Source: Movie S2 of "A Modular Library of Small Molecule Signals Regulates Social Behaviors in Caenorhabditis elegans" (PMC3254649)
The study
The authors compare the small molecules made by wild-type C. elegans and by daf-22 mutants, identify ascarosides (glycolipid-like signals) that carry an indole group, and use synthetic samples to test how worms behave towards them.

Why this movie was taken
It is an example of the spot assay, which tests the response of worms to a point source of a compound. The worms are N2 (wild-type, solitary strain) hermaphrodites, used as young adults, on an agar plate. One worm was placed on each of the two spots marked X, at the top and bottom. The two small black circles are the scoring regions: the right one received 100 fmol of the indole ascaroside icas#3, the left one is the control. The large outer ring is not explained in the text. Greyscale imaging, no fluorescent marker, single panel. Playback is 40× actual speed; no clock or scale bar is printed, and frame interval and total duration are not stated.

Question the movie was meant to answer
How do the hermaphrodites move on the plate, and does their behaviour differ between the treated circle, the control circle and the rest of the agar?

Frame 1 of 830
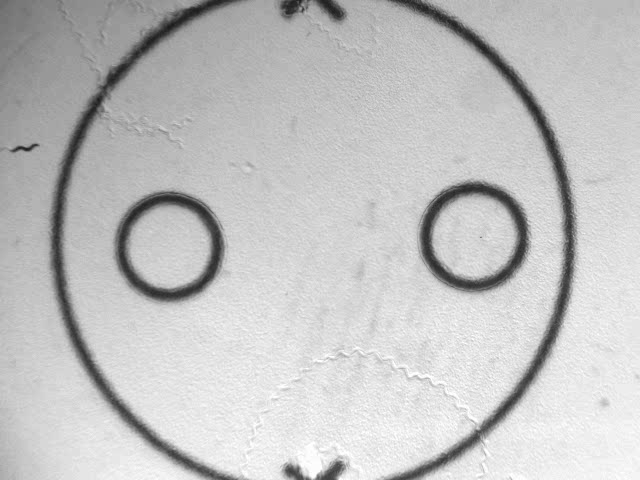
The system is an adult hermaphrodite *C. elegans* crawling on agar while its nervous system samples chemicals around it. The worm propels itself by alternately contracting dorsal and ventral body-wall muscles, sending a bending wave along the body. From other work, sensory neurons, many with endings in the paired amphid organs of the head, detect ascarosides, and downstream interneurons change speed, reversals and turning. N2 worms are normally solitary, so staying near a signal made by other worms would be informative. This assay asks whether 100 fmol of icas#3 in the right circle makes worms enter, linger or return more than they do at the control circle.

At this moment neither scoring circle holds a worm. The one clearly visible animal lies outside the large ring on the control side, its body bent into the wave used for crawling. A fresh groove trails from its outer end and none lies ahead of it, so it is probably heading toward the arena. Worms have already explored the plate, because their undulations have left wavy grooves in the agar: one arcs across the lower arena, and others run near the top X and the upper control side. No obvious groove crosses either circle, so there is no sign yet of a response to icas#3. The second worm is probably out of view.

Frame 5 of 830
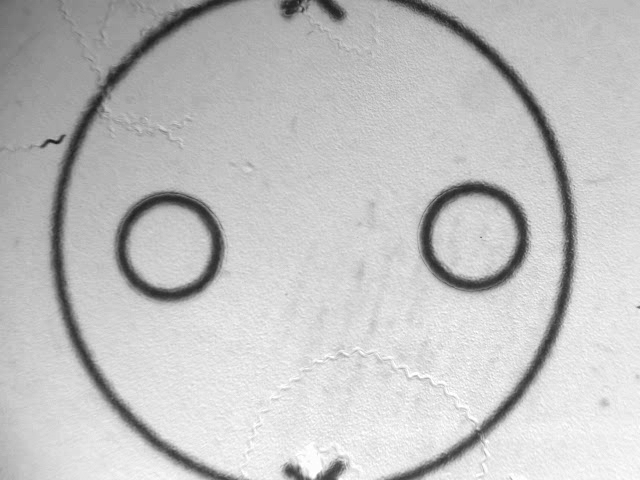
The worm on the control side is in a forward run, carrying its bending wave toward the arena. It advances by about one body length without a visible reversal or sharp turn, and its leading end comes within a fraction of a body length of the large ring, with a fresh wavy groove behind it. This confirms the inward heading its trail suggested. From other work, forward crawling uses B-type motor neurons, promoted by AVB command interneurons: cholinergic excitation of muscle on one side is paired with GABAergic inhibition on the other, and stretch feedback passes each bend tailward. The leading end is therefore probably the head.

Its path slants toward the old tracks above the control circle, so nothing yet suggests steering by icas#3; ordinary exploration is enough to explain this run. A dark tip has also appeared at the far edge of the view beyond the treated circle, probably the second worm, though too little shows to be sure. Both scoring circles remain empty.

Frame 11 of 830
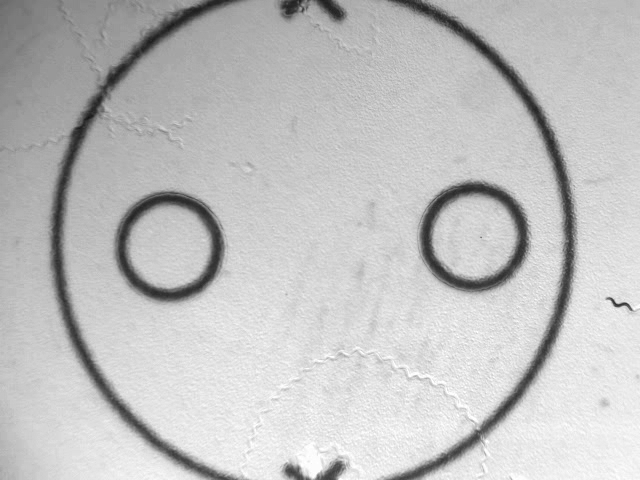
The second worm is now clearly in a forward run toward the treated side, confirming that the dark tip noted earlier was an animal. It has advanced about one body length and brought its whole body into view, with a wavy groove behind it and no visible reversal, so the propagating bends are producing steady thrust. Its leading end, probably the head, points roughly toward the icas#3 circle, still about three body lengths away.

That heading alone does not show attraction. Ascarosides have low volatility, so the cue probably spreads mainly through the agar, and whether it reaches this worm is unknown. A run that happens to lead inward would look the same; slowing, turning or lingering at the circle would be stronger evidence.

Meanwhile the control-side worm has carried its forward run onto the large ring, where the ink partly hides its body near the older tracks. Both scoring circles remain empty.

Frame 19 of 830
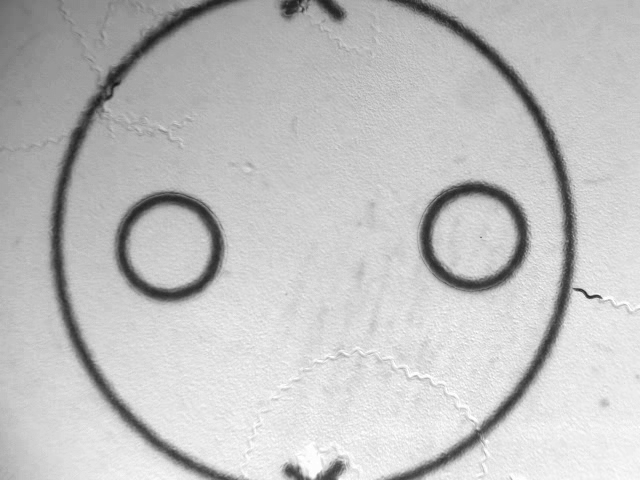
The worm on the treated side is sustaining its forward run, covering about one more body length without a reversal or sharp turn, and its leading end has just reached the large ring. Its tail lies in the same narrow, wavy groove its front cut. Each body segment therefore follows the one ahead with little slip, as expected when surface tension presses the body into the agar and the groove walls resist sideways motion.

The run stays nearly straight, on a line that would cross the treated circle off-centre, about two body lengths ahead. In other chemotaxis work, worms steer by biasing head bends or by changing how often they reverse and turn. Neither is evident here, so this still fits undirected exploration; contact with icas#3 cannot be judged.

The control-side worm also advances, but its course has bent along the ring, away from the control circle. It overlaps older grooves, which may be guiding it. Both circles remain empty.

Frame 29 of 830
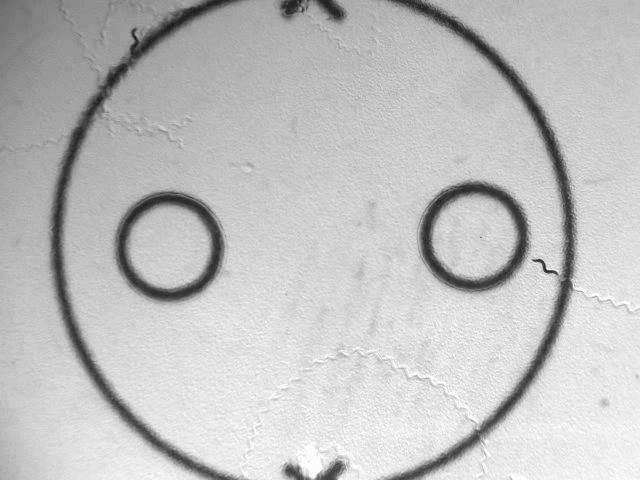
The worm on the treated side keeps up its forward run at an almost even speed, and is now inside the large ring with its leading end about a third of a body length from the icas#3 circle. It has crossed the ink without reversing. It covers about one and a half body lengths, split nearly equally between the two halves of the interval, or roughly 0.15 body length per frame. There is thus no sign yet that it slows as it nears the source.

Its course has turned by somewhat under twenty degrees at the ink. The old line would have passed the circle's centre on one side; the new one would pass it on the other by about the same distance, so the turn does not improve its aim. From other work, gradual curving can arise when sensory input biases dorsal and ventral head bends, through interneurons such as AIY and AIZ acting on head motor neurons. Chance or a deflection by the ink explains this curve equally well.

The control-side worm emerges outside the ring and moves farther from the control circle. Both circles remain empty, so neither entry nor retention has been tested.

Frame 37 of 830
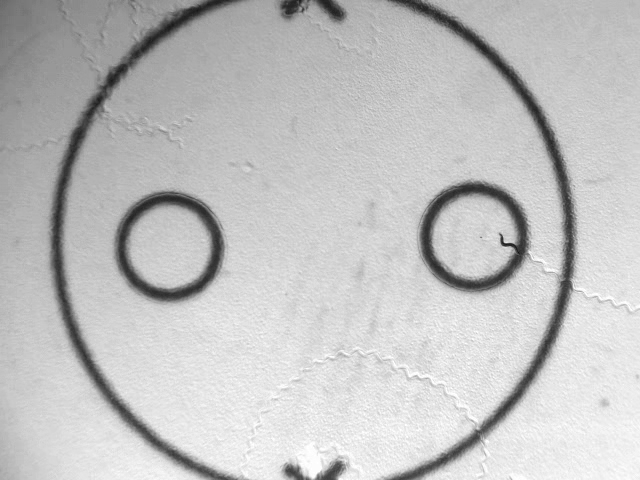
The worm on the treated side makes the first entry into a scoring circle, so its head sensory endings are now probably exposed to icas#3. It crossed the ink of the treated circle and advanced about one and a half body lengths overall, leaving a continuous groove behind it. Nearly all of its body is now inside. It has not slowed: its last step, off the ink and into the circle, is as long as any during the approach.

Once inside, its leading end is bent off the entry line. The same worm bent its head about as deeply while running between the rings, so this is probably one stroke of ordinary undulation rather than a turn set off by the compound. In other work, attraction to indole ascarosides needs the ASK sensory neurons and their target AIA, an interneuron that integrates chemosensory input [PMC3254651]. Entry alone does not show attraction; whether the worm now slows, reverses or stays will be more telling.

The control-side worm has crawled out of view, leaving the control circle unvisited.

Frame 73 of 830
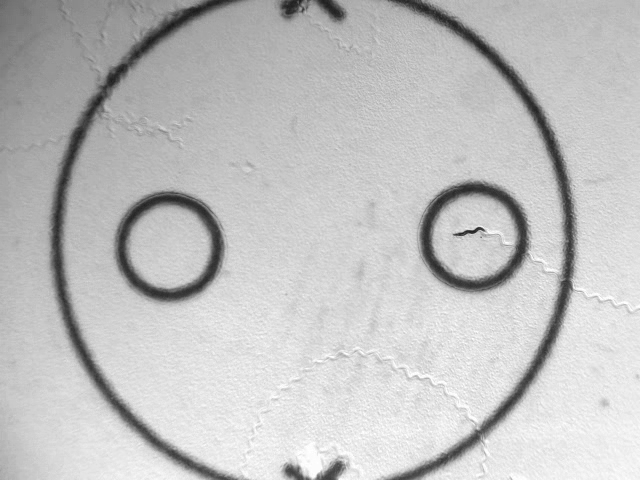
The worm's forward run breaks up inside the icas#3 circle, the first behavioural change that fits a response to the compound. It carries its entry speed only a few frames farther, until its body is clear of the ink, then slips back by roughly a sixth of a body length and hesitates. It moves on in one short advance and then only creeps. Its net gain is about one and a half body lengths, a distance it covered in roughly a quarter as many frames while entering. In the second half of the interval it makes about 0.02 body length per frame, nearly eight times slower than on entry, as it passes the centre with its anterior body nearly straight.

Its whole body is clear of the ink, so drag from the mark does not explain the slowing. Chemosensory input has probably reduced the forward drive to the motor neurons, lowering the rate and depth of body bends. From other work, worms also slow on bacteria through dopamine signalling, but whether icas#3 uses that route cannot be seen here. Spontaneous slowing or a local difference in the agar remains possible, and the control circle is still unvisited, so there is no comparison yet.

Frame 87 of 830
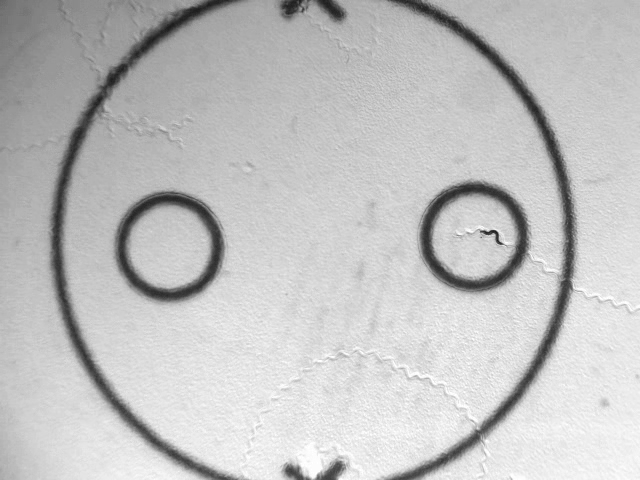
The worm interrupts its slow forward run with a long reversal, then starts forward again, all inside the icas#3 circle. It first backs almost one body length along its own groove in about six frames, uncovering the wavy track it had just cut past the centre. This backward speed matches its forward speed on entry and is several times faster than the creep before it, so the earlier slowing was not a failure of the muscles to make thrust. From other work, reversals use AVA command interneurons and A-type motor neurons, which send the bending wave from tail to head.

The tail nears the ink but stays inside. The worm then creeps forward only about a sixth of a body length in the same groove, without the sharp turn that often follows a long reversal.

Backing up after passing the centre would keep a worm near an attractant if it sensed the concentration falling. Avoidance or a spontaneous reversal could look the same, but resuming its course inside the circle argues against strong repulsion.

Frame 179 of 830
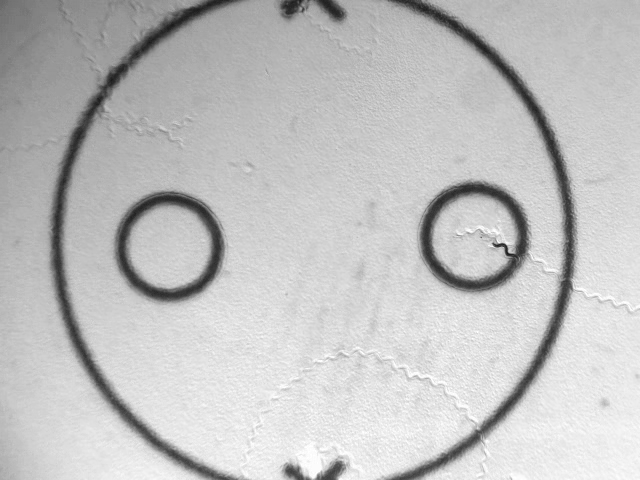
The worm has switched from travelling to dwelling in the icas#3 circle: over this long interval it shuttles back and forth with almost no net travel. It backs toward its entry point until its tail meets the ink, swings its anterior body away from the old groove, then returns toward it. A short forward advance follows, and it ends backed up again with its head on the newer heading. Short side branches and a broadened track record these repeated probes.

Probably, the forward (AVB) and backward (AVA) command circuits are alternating without either sustaining a run, while head motor neurons redirect the anterior body. Each sweep could let the amphid neurons resample the compound locally.

Staying this long after such a brisk entry strengthens the case for retention. But the worm now sits near the margin, so repeated withdrawal from the centre, or spontaneous local search, remains possible. The control circle is still unvisited.

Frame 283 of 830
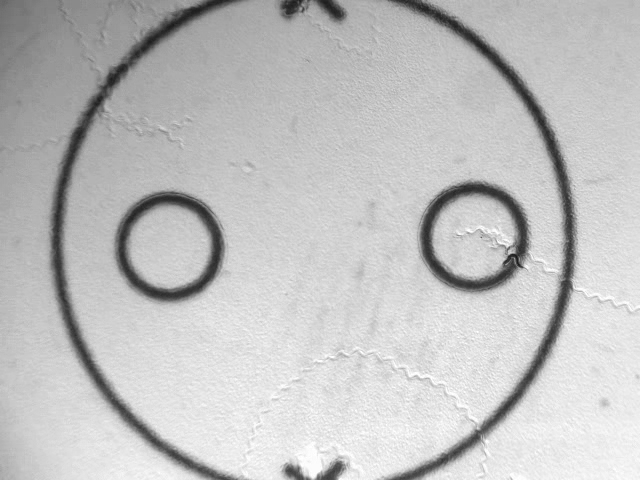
The worm stays in its slow dwelling state but drifts backward, so that its body now straddles the ink of the treated circle. Early in the interval it backs until its tail reaches the outer edge of the ink, then recovers part of that. Its anterior body swings along the inner edge of the ink and back toward the old groove, with little travel. A second, longer withdrawal then pushes about a quarter of the body out beyond the ink. Finally the anterior half bends deeply to the other side, leaving the body hooked, with the head just inside the ink and pointing along it rather than at the circle's centre.

A reversal followed by a deep bend is a common way for worms to reorient. From other work, head and neck motor neurons such as SMD and RIV shape such turns as the backward command circuit (AVA) gives way to forward drive.

The turn keeps the head near icas#3, which fits local search. Yet the net drift is outward, so the animal may instead be withdrawing from the compound, or the ink may be affecting it. The direction of its next run will help separate these. The control circle is still unvisited.

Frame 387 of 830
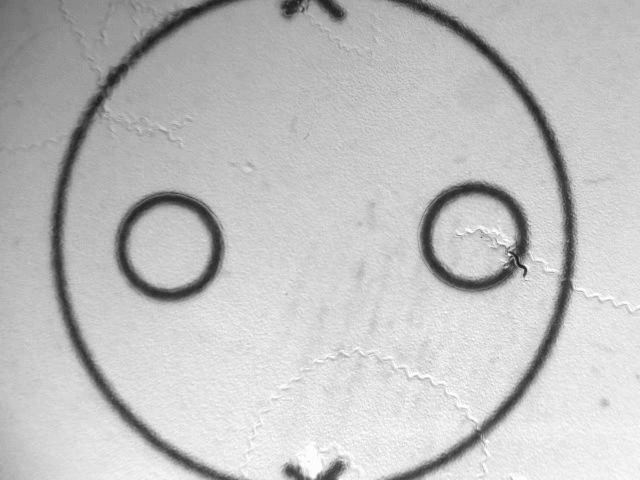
The worm first holds its hooked posture for about half the interval and then shuttles across the edge of the icas#3 circle, so the run that might have separated search from withdrawal has not come. While hooked, it presses its head farther onto the ink and hardly travels. The head then lifts off the ink and points into the circle, leaving a short side branch. Only after that does the worm back out, move partway in, and make a longer withdrawal that leaves more than half of its body outside. A partial advance, a second withdrawal and a final forward recovery follow. The strokes nearly cancel, but by the end over a third of the body lies beyond the ink, and the tail cuts a path beside the entry groove instead of retracing it.

Probably the head and neck muscles first held a sustained one-sided contraction with little locomotor drive; later the forward and backward circuits traded control again, while the head swung back toward the older groove.

The continued outward drift weakens the case for attraction to the centre, yet the worm neither turns away nor leaves, which argues against strong repulsion. Outward spread of the compound could hold it here, as could ink or spontaneous low activity. The control circle is still unvisited.

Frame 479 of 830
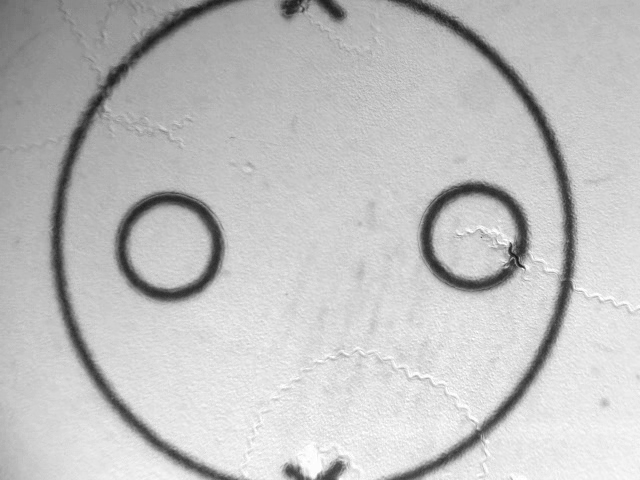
The worm's outward drift has stopped and slightly reversed, while it stays in the dwelling state across the ink of the treated circle. Early in the interval it creeps forward about a quarter of a body length, drawing its tail back toward the ink and leaving an empty groove behind it. After that the tail hardly moves while the head changes heading, first toward the old groove and then away to its other side.

The head can swing while the rest stays put because nerve-ring motor neurons control the head and neck muscles, whereas ventral cord motor neurons drive most of the body. Probably the worm is sampling nearby agar with little locomotor drive. In other work on food, serotonin promotes such dwelling and the neuropeptide PDF promotes roaming; whether icas#3 engages either is unknown.

The inward recovery weakens the case for steady withdrawal, but it is too small to show attraction to the centre. Ink or spontaneous low activity could also hold the worm here, and the control circle remains unvisited.

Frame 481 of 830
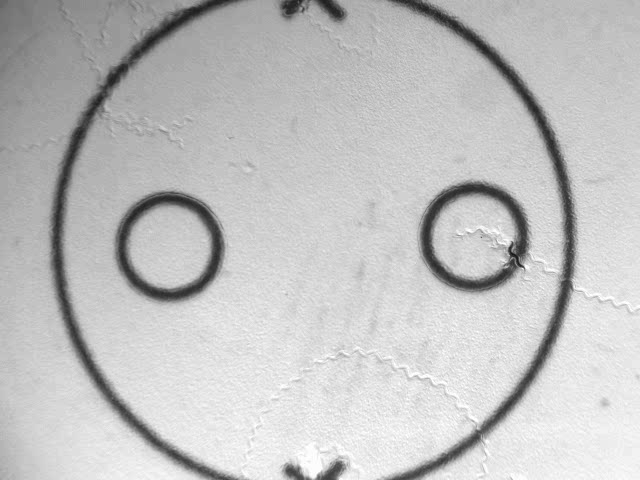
The worm remains in its dwelling state across the ink of the treated circle, with no net travel in these two frames. The tail holds its place and the body keeps the same bends; any change at the head tip is too small to call a new head swing. When it entered the circle, the same animal would have covered roughly a third of a body length in this time, so the forward and backward circuits are probably both giving little drive at this moment.

So brief a pause cannot separate retention by icas#3 from ink effects or spontaneous low activity. The control circle is still empty and its surroundings show no fresh groove, so the comparison the assay needs is still missing.

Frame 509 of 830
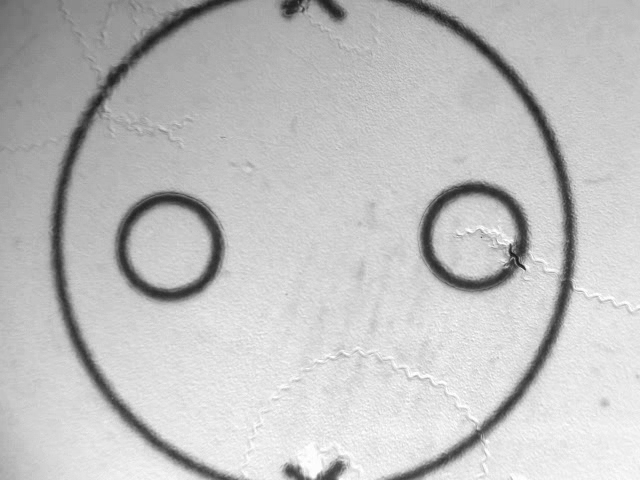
The worm has all but stopped locomoting. It stays across the ink of the treated circle and slips backward by less than a tenth of a body length, whereas at its entry speed it would have covered about four body lengths in this many frames. The bends of the mid-body keep their place and only the head end shifts slightly, so no wave is travelling along the body in either direction.

The worm holds its curved posture, so this looks more like an arrest of the locomotor rhythm than a complete loss of body shape, although the groove could passively hold the bends. In other work, the GABAergic and peptidergic neuron RIS can halt crawling while muscle tone and posture are kept [PMC6736843]; whether it acts here is a guess.

The longer stillness supports strong locomotor suppression, but not attraction toward the circle's centre. Ink or spontaneous inactivity remain alternatives, and the control circle is still unvisited.

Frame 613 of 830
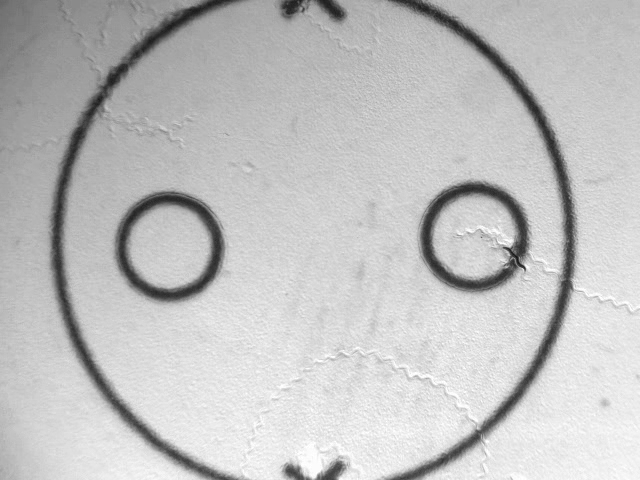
The worm goes almost nowhere for the whole interval, but its head never falls fully silent. Mid-body bends keep their places and the tail slips back and forth by only about a tenth of a body length. Meanwhile the head tip makes repeated small swings between the inner edge of the ink and the agar beside it. Near the end the head makes its widest swing, into the circle and away from the ink, without forward travel. If the entry run was at a typical adult speed, frames are roughly a second or two apart, so the lack of travel probably lasted a couple of minutes, too long for the brief pause between forward and backward crawling.

The head swings show that the worm is neither paralysed nor held fast at the head by the ink. Probably head motor neurons such as SMD and RMD stay active, while ventral cord motor neurons receive too little drive to propagate a wave along the body. That fits low-drive dwelling better than full quiescence.

Inward pointing fits local sampling of the compound, but one swing does not show attraction. The worm's persistence strengthens the case for retention near icas#3; with the control circle still unvisited, spontaneous inactivity remains possible.

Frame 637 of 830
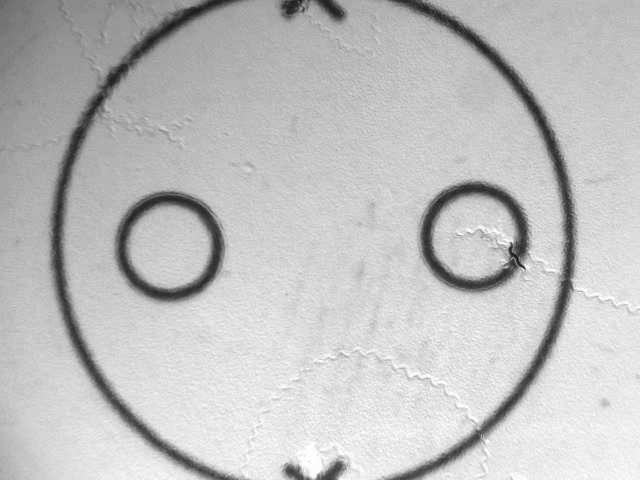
The worm combines a head swing with two slight backward slips, but neither grows into a run. Early on, the whole animal slides back by about a tenth of a body length, bending its tail farther out, as its head leaves the inward heading. It then recovers while the head bends to the inner edge of the ink, beside the old groove. A second, similar slip and recovery follow, and the worm ends very slightly farther in. The head stays on roughly that side, and no full wave passes along the body.

Adult worms crawl lying on one side, so the head swing is a dorsal–ventral bend. Probably head muscles on one side have contracted while those opposite relaxed. The slips suggest that the backward and forward circuits are also reaching the body briefly and weakly. The swing would carry the amphid endings to nearby agar.

Such small probes fit low-drive dwelling better than unbroken quiescence. The worm still neither leaves nor moves toward the centre, which supports retention near icas#3 but not attraction to its peak. The control circle remains unvisited.

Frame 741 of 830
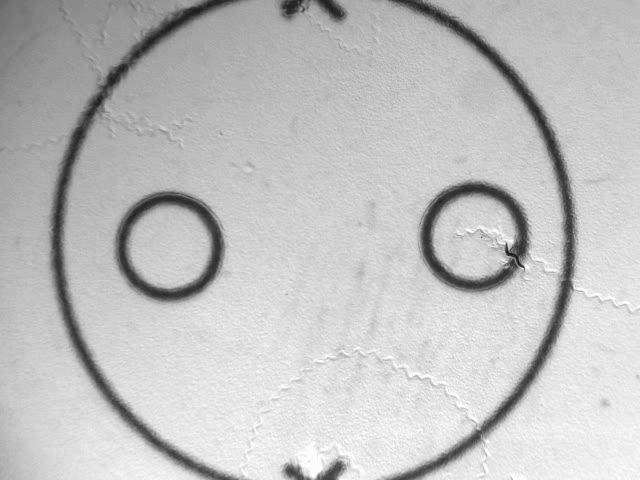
The worm's body-wall motor circuits become more active, producing three short back-and-forth strokes of growing size, yet it remains dwelling across the ink of the treated circle. It backs by about a seventh of a body length and recovers, with its head at the ink's inner edge. It then backs farther, swinging its head into the circle as it recovers. The third stroke is the largest, roughly a quarter of a body length, and pushes the tail well beyond the ink before the worm creeps forward again. For the last third of the interval the tail rests almost where it began, while the head bends toward the old groove and back.

The rear half takes part in every stroke. Probably the backward and then the forward command circuits repeatedly recruit ventral cord motor neurons, without sustaining a travelling wave. The reversible movement also makes it unlikely that the ink is simply holding the body fast.

Failing to leave after regaining movement supports retention near icas#3. Each return stroke merely cancels a withdrawal, though, so the worm shows no approach to the centre, and the control circle remains unvisited.

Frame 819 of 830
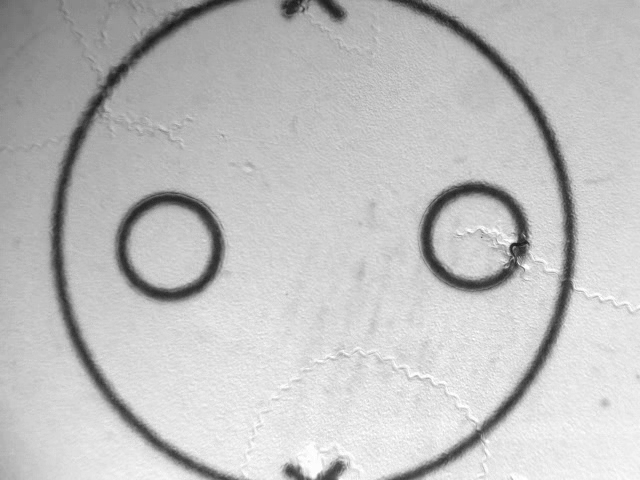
The worm shifts from short strokes to real forward crawling, first back inside the icas#3 circle and then out across its edge. It backs out about a quarter of a body length, reverses that stroke and crawls along the ink's inner edge, drawing its tail in by more than half a body length from its outermost point. This leaves an empty groove and brings nearly the whole body inside for the first time since it settled on the ink. Its head pokes across the ink, withdraws, and curls toward the circle's interior. The worm then backs briefly, and its anterior half folds over the ink until the head reaches the outer edge.

Probably forward drive has partly recovered while head and neck motor neurons such as SMD strongly contract muscle on alternate sides. Unlike the earlier probes, these bends involve much of the body and carry it along.

Two outward head thrusts separated by an inward one look like indecision at the margin. The outward heading at the end weakens the case for continued retention and could begin departure, perhaps as sensory neurons adapt or the local cue fades. It could also be another local turn, because no sustained run has followed. The control circle remains unvisited.

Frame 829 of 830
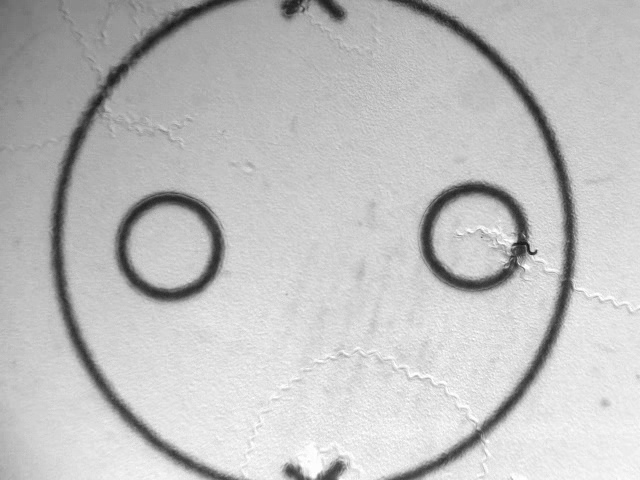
The worm turns its outward bend into forward crawling, starting to leave the icas#3 circle after staying in or across it for nearly 800 frames. It hardly moves at first, then advances about half a body length. The anterior body emerges beyond the ink beside the entry groove, while the rear body follows through the bend the front had made. Forward drive through AVB and B-type motor neurons has therefore probably recovered enough to pass a bend tailward, which head swings alone did not do.

The advance is still slower than the entry run and tapers off as the head curls, so it may be another local excursion. Sensory adaptation, dilution of the cue or a spontaneous state change could each explain it.

Overall, the long stay after one brisk entry fits retention near icas#3, mostly at the margin. Neither worm entered the control circle in the observed frames, so this example cannot by itself separate the compound from ink or spontaneous dwelling.

